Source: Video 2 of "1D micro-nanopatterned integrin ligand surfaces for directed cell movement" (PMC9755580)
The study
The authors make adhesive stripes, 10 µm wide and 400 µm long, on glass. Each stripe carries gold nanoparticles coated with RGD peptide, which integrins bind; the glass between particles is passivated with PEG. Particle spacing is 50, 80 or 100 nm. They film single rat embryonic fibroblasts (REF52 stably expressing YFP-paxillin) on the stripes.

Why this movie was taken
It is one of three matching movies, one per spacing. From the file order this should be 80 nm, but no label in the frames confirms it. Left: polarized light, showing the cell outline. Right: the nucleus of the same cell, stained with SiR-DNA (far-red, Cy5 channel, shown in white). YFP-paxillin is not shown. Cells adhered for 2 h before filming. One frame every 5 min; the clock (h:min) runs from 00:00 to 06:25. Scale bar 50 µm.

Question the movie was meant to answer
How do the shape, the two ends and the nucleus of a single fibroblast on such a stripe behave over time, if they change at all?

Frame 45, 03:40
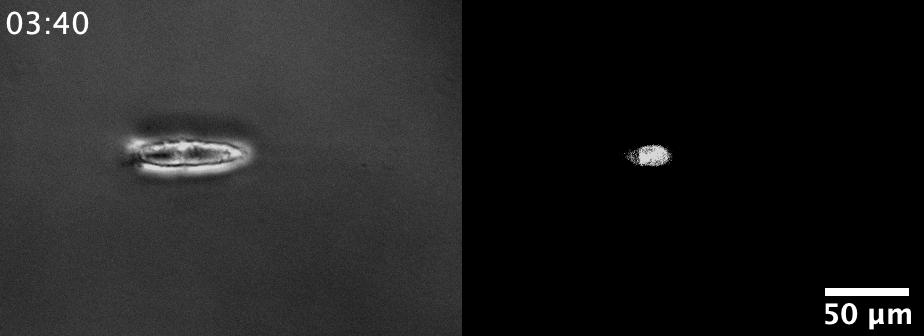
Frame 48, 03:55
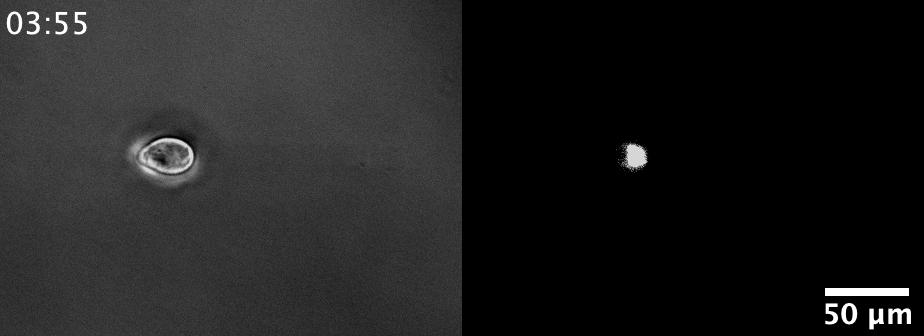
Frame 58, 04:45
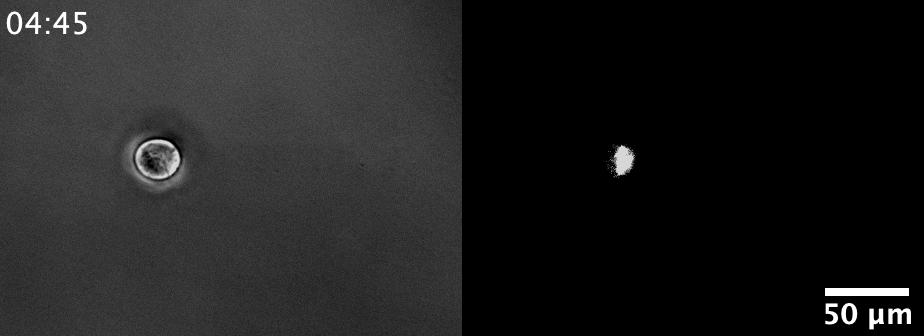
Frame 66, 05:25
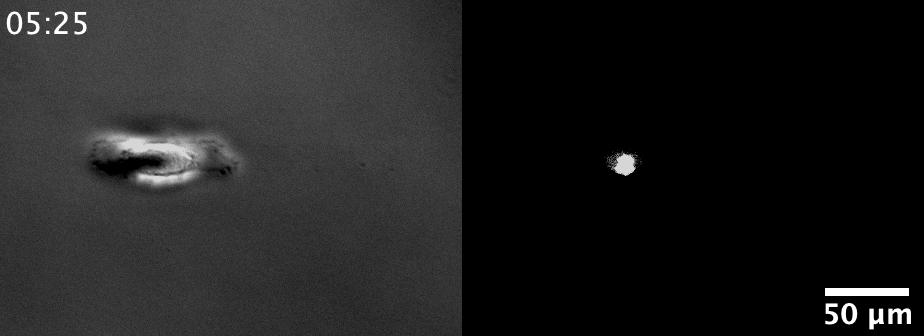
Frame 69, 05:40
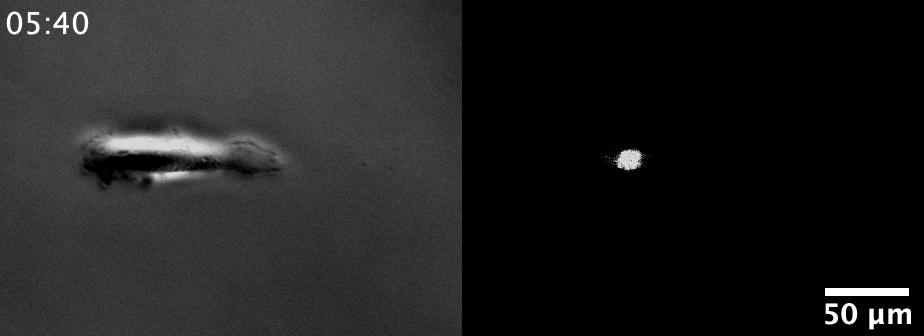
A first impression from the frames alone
The cell completes a mitosis-like cycle but respreads with one large nucleus, suggesting exit with failed segregation or cytokinesis. Seen: the cell recoils at 03:40, is a ball by 04:10, shows a DNA bar from about 04:20 to 05:00, and respreads from 05:10 with one nucleus. That nucleus grows to about 19 by 14 µm, close to the starting 23 by 13 µm; no definite furrow or second DNA mass appears. Established: drug-induced mitotic slippage usually follows hours of arrest, and illuminated SiR-DNA can impair segregation and cytokinesis (PMC10509460, cited in the summary). Inference: exit about 40 min after the bar formed looks more like checkpoint-satisfied exit with failed separation than like slippage. If so, some migration tracks from dye-stained cells may be tracks of newly tetraploid cells. Projected area is a poor measure of DNA content, because the nucleus may only be flatter.

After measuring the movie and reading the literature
Filmed cells seem to try dividing, then fail
In two of the paper's three movies with a DNA stain, a "migrating" cell appears to round up for cell division, line up its chromosomes, and spread out again as one cell with one nucleus instead of two; why is untested.

What cannot be tested comes first. There is no z-stack, no unsaturated DNA signal, no spindle or envelope marker, and no unstained control. DNA content and cause therefore stay open, and failed separation is inferred from shape.

The first reader's observation holds. At 03:40 the spread cell recoils and becomes a ball. Its DNA, first elongated along the stripe, becomes a bar across it, sharpening to 16.5 by 10 µm by 04:55. Between 05:00 and 05:05 the bar collapses into a compact mass while the ball elongates along the stripe. A shallow notch lasts one frame; the cell respreads. The nucleus regains its area (177 before, 171 µm2 at the end).

Alone, this bar is broad and partly saturated, so a compacted interphase nucleus was a fair rival. Of the two other movies with a DNA channel, one repeats the event. Video 1 shows it more clearly: sudden condensation, a lobed mass, a bar across the stripe, collapse with elongation, blebbing ends, then one growing oval nucleus. Video 3 does not: its cell recoils, but its nucleus stays along the stripe and does not condense, though it never rounds fully. Across the two rounding cells, 92 of 93 frames show one DNA mass at four thresholds; the exception splits only at the highest.

So 2 of 3 cells probably entered mitosis, aligned their chromosomes and left without separating them; I put failed separation in both at about 75%. Against it: a transient signal dip at frames 62-63, which a change of focus or a hidden set could cause; broad bars; 5-min sampling; and a slow 85 min in the main movie against about 25 min in Video 1.

The cause is untested. Cells carried SiR-DNA at 1:2000 with Cy5 exposure every 5 min. PMC10509460 shows that this dye under 640 nm light entangles sisters and obstructs cytokinesis, but its rate fell at 5-min intervals, it describes bridges, and mitotic timing was normal. Adhesion, serum or clone effects remain possible.

The source paper shows these two sequences in Figure 3A and 3B as representative stick-slip migration. Passages read mention no division or exclusion of mitotic cells. Figure 6's fixed cells do not decide the matter. What is new is narrow: two example recoils look like failed divisions. How many of the 150 tracked cells did the same, and whether it alters the spacing result, was not measured. Scoring division per cell, with and without dye, would test it.

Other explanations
1. Interphase rounding after loss of adhesion (stick-slip), nucleus merely compacted: about 7% for Video 1, 15% for the main movie. For: the paper's account; interphase cells do round and leave retraction fibres (PMC10165398); the main-movie bar is broad. Against: in Video 3 a recoil to 75 µm leaves the nucleus 17 x 9-10 µm along the stripe, area rising from 118 to 133-152 µm2, whereas Video 1 at 82 µm is already condensed to 125 µm2. Compaction does not predict a lobed stage, a sharpening bar and sudden collapse. Caveats: Video 3 is one cell and never becomes a ball; at 82 µm (frame 45) the main-movie nucleus was not yet smaller (178 µm2), only brighter.

2. Normal division with the second daughter out of focus, overlapping or lost: about 10%. For: single plane, clipped display, signal dip at frames 62-63. Against: elongation along the stripe, no second cell or DNA mass later, nucleus and cell regain their size, and it would have to happen in both cells.

3. Cytokinesis failure after successful segregation (binucleate, nuclei overlapping): about 5%. Against: one mass in 92 of 93 frames.

4. Checkpoint slippage after arrest: about 5% for Video 1, 15% for the main movie (a route to the same single nucleus). Against: Video 1 exits within about 25 min with an aligned bar. The 85 min of the main movie leaves delay open.

5. Cause other than dye (RGD adhesion, confinement, 1% serum, existing polyploidy): about 50% together. No control.

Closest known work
Nearest, opened: PMC10509460. SiR-DNA plus 640 nm light causes severe anaphase bridges that block spindle elongation and obstruct segregation and cytokinesis, with normal plate formation and timing. Same: dye, plate formation, failed separation. Differs: four human lines, bridges at high resolution; passages read do not describe one re-formed nucleus. Left as new here: two rat fibroblasts with a single-nucleus outcome, and that these are the published stick-slip examples at 50 and 80 nm.

PMC5962532 (opened): SiR-Hoechst causes DNA damage responses and G2 arrest below 1 µM. Same dye and dose range; different outcome.

PMC10165398 (opened): interphase rounding resembles mitotic rounding; supports the main rival.

PMC2525683 (abstract only): topoisomerase II loss blocks centromere separation, yet cells exit mitosis on time. Same logic, different cause.

PMC4686863 (abstract only): topoisomerase II inhibition in PICH-null avian cells gives non-disjunction and aborted cytokinesis.

PMC4571092 (abstract only): matrix compliance and cytokinesis; alternative cause.

PMC11062138 (abstract only): review of 1D mesenchymal migration; abstract does not address mitotic recoil mistaken for slip.

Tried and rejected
- Integrated DNA intensity as DNA content: not usable. The main movie plateaus near 214 and dips to 71k at frames 62-63; Video 1 saturates when round; Video 3, without any such event, drifts from 52k to 82k. Video 1 does not halve (about 68k before, 98k at frames 33-34), but this is weak.
- Hidden second nucleus: component counts at four thresholds, log-scaled display and far-signal search found none. The main-movie background is clipped to zero, so a faint second mass could be hidden; Video 1, with visible noise, is the better test. None excludes masses stacked in z.
- Furrow: only a one-frame, one-sided notch in the main movie and squaring-off in Video 1; not counted as cytokinesis.
- Repeated frames, drift, splice: excluded.
- Searches for mitotic recoil mistaken for stick-slip, or adhesion-caused failure on nanopatterns: no match.

